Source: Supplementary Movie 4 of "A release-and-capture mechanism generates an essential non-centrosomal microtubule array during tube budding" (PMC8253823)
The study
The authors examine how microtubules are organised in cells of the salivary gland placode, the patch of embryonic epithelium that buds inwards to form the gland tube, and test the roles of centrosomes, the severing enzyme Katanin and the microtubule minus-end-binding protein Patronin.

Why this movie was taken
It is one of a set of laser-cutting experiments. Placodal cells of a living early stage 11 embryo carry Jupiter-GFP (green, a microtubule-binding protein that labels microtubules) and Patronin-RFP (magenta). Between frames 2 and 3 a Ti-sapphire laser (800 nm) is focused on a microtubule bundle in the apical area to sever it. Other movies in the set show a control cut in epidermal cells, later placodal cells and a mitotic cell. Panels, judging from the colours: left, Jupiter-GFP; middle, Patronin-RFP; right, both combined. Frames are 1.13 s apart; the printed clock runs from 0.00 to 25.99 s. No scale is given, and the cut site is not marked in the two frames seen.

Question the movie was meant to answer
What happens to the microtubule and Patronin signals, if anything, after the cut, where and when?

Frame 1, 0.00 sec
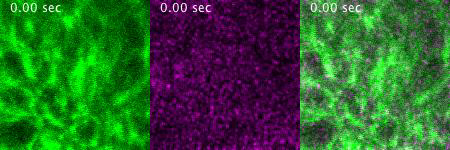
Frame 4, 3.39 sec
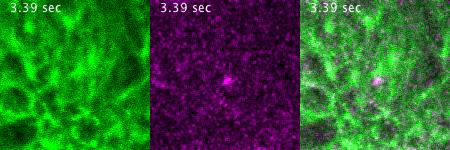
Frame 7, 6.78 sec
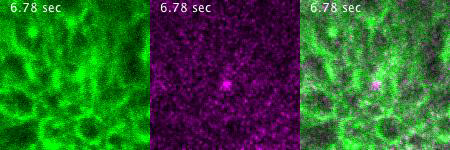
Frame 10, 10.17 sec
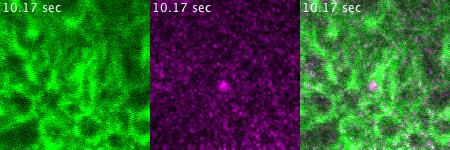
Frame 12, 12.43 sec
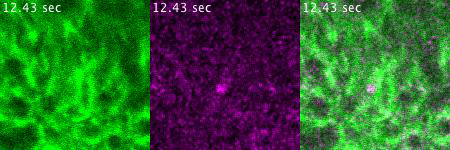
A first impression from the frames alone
Patronin focus appears at full strength in one frame, with no visible build-up. Seen: no Patronin-RFP cluster in frames 1-2, then a compact focus at or near its maximum in the first frame after the cut, staying near that level to about 8 s. Established: Patronin/CAMSAP proteins bind free minus ends. Inference: either a ready cytoplasmic pool fills a limited set of severed minus ends in under about 1.1 s, or existing low-level lattice-bound or microtubule-associated Patronin is collected locally, or the laser makes an instant autofluorescent scar in dense material. The missing rise phase is unusual for recruitment and is the strongest reason to test the scar explanation. The companion microtubule-free shot argues against a general light effect but not against damage to dense bundles.

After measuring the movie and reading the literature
Laser cut makes a red spot within one frame
In all three movies in which a laser cut microtubules in fly embryos, a red spot was already at about full brightness in the next image, about one second later by the printed clock; it may be very fast binding of Patronin or a red mark made by the laser, and the test that would separate the two was not found and cannot be run on these movies.

The test that would settle the cause, the same cut in embryos with Jupiter-GFP but without Patronin-RFP, was not found in the paper and cannot be run on these movies. What follows separates what is seen from that untested cause.

Seen: when microtubules are cut, a red focus is present at about full strength in the first frame afterwards, in 3 of 3 movies (early placode, stage 12 placode, spindle), and in 0 of 1 microtubule-free control. In this movie integrated red goes from 4254 to 18120 and stays at 13900-16400 to about 8 s, against a noise SD of 1737. Some core pixels are clipped, and the clock across the laser step is taken on trust. A broad box measure on this single movie does not beat the control's noisiest frames; the compact spot does.

The paper already plots this. Fig. 7l has placode means at their maximum at the first point after severing, and Supplementary Fig. 5j has nearly all the spindle rise there. The authors read it as very rapid recruitment of Patronin to new minus ends. I found no discussion of the missing build-up.

Untested: why it is so fast. Direct binding is plausible. The nearest outside result, CAMSAP1 on laser-cut spindle fibres, shows immediate recruitment but a peak only at 5-10 s. A mark made by the laser is about as plausible. In 2 of 2 placode movies the spot lies inside the patch where Jupiter-GFP was just lost, not clearly on one fragment's end, and the spindle's red channel is blank until the pulse. GFP can be turned red by light absorbed by its 405 nm form, with green loss and 561 nm excitation, in Drosophila on the same microscope model. Reaching that form with 800 nm light is my inference. The control shown was aimed at a Jupiter-poor area, so it lacks much of the GFP as well as the microtubules.

Results against the laser reading: at stage 12 the red spot lasts to the end while green refills, and even rises slightly between frames 8 and 14. Converted Jupiter free to exchange would have washed out; only trapped material could stay. A broadband scar alone fits poorly, because green at the spot falls below its surround. Result against both: the plotted cuts vary widely, and a good share lie near the control value.

I put Patronin binding and a laser product at 45% each and local collection or a mixture at 10%. The observation is in the paper; what remains is a caution about a control I could not find.

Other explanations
(B) Patronin-RFP binding new minus ends from a ready pool, the authors' reading, about 45%. For: Patronin is a minus-end binder; the stage 12 focus lasts while green refills; human CAMSAP1 is described as immediately recruited to ablated k-fibre ends; the averaged spindle curve drifts up from about 2.85 to about 3.15 by 6-8 s, within its error band. Against: CAMSAP1 peaked only after about 5-10 s, whereas 3 of 3 movies here are at about maximum in the first frame; no clear placement on one fragment; no tag-free control found. The plotted cuts vary widely: by eye, a good share of the early placode and spindle points in Fig. 7m and Supplementary Fig. 5k lie near the control value, so not every cut gives a strong focus. Neither reading predicts this on its own. (C) Local collection of lattice-bound Patronin, or a mixture, about 10%. (D) Broadband scar alone: less likely than a red-only product, since green at the spot falls below its surround, but GFP loss could hide weak green emission. (E) Compression, splice or display artefact: unlikely; the focus is tracked for ten or more frames in 3 of 3 files and the red field mean changes only from 62.5 to 64.6 at the cut in the main movie. (F) Hidden extra time during the laser step: not excluded; Methods give 1.13 s imaging, cut after the second time point, 800 nm, 80% power, 1 iteration.

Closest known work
Nearest: PMC8253823 (source, opened in passages and figures), same observation, read as Patronin recruitment. Next, PMC5706958 (opened): laser-cut k-fibres in PtK2 cells; GFP-CAMSAP1 immediately recruited, peaks at about 5-10 s, then falls; n = 13 ablations; same family and assay, but a green tag and a later peak. For the rival, PMC4493561 (opened): GFP turned red by 405 nm light in plant, Drosophila gut and rat cells; differs in one-photon light and repeated iterations. PMC7405548 (opened): GFP redding mechanisms, red forms stable for tens of minutes. PMC3590135 (opened): femtosecond axotomy in worms, damage seen as autofluorescence in 33 of 44 damaged cases. PMC7043892 (opened): immediate autofluorescent scar after 405 nm wounding of worm epidermis. PMC6469034 and PMC5053806 (opened): no laser-severing match in the first, no recruitment kinetics in the passages read of the second. Left as new: only an untested caution, that the microtubule-free control shown is also Jupiter-poor and the spot sits in the green-loss patch.

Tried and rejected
Fixed-ROI decay was rejected because the focus drifts. The box-over-field ratio on single movies was too noisy: control frames reach 1.32 and 1.63 against 1.39 in the main movie, and it is inflated in the spindle (about 17) by a near-zero background. The strongest green loss in the control (128,86) is a moving structure, not the cut, and the dark hole near (77,72) has no red gain. A faint control red gain at (40,91), about 9.5 px from the cut position I estimated from Fig. 7i: nothing at the estimated target itself (percentile 0.22-0.74); best within 10 px exceeded by 0.000-0.087 of random searches across six settings. It was chosen after the fact and the target is approximate, so no claim is made. Green at that target dips from 77 to 63 at f3 while the field falls from 94 to 87. Spindle focus-to-pole distance and extent of green loss were unusable because the pole leaves the field and the spindle fades.

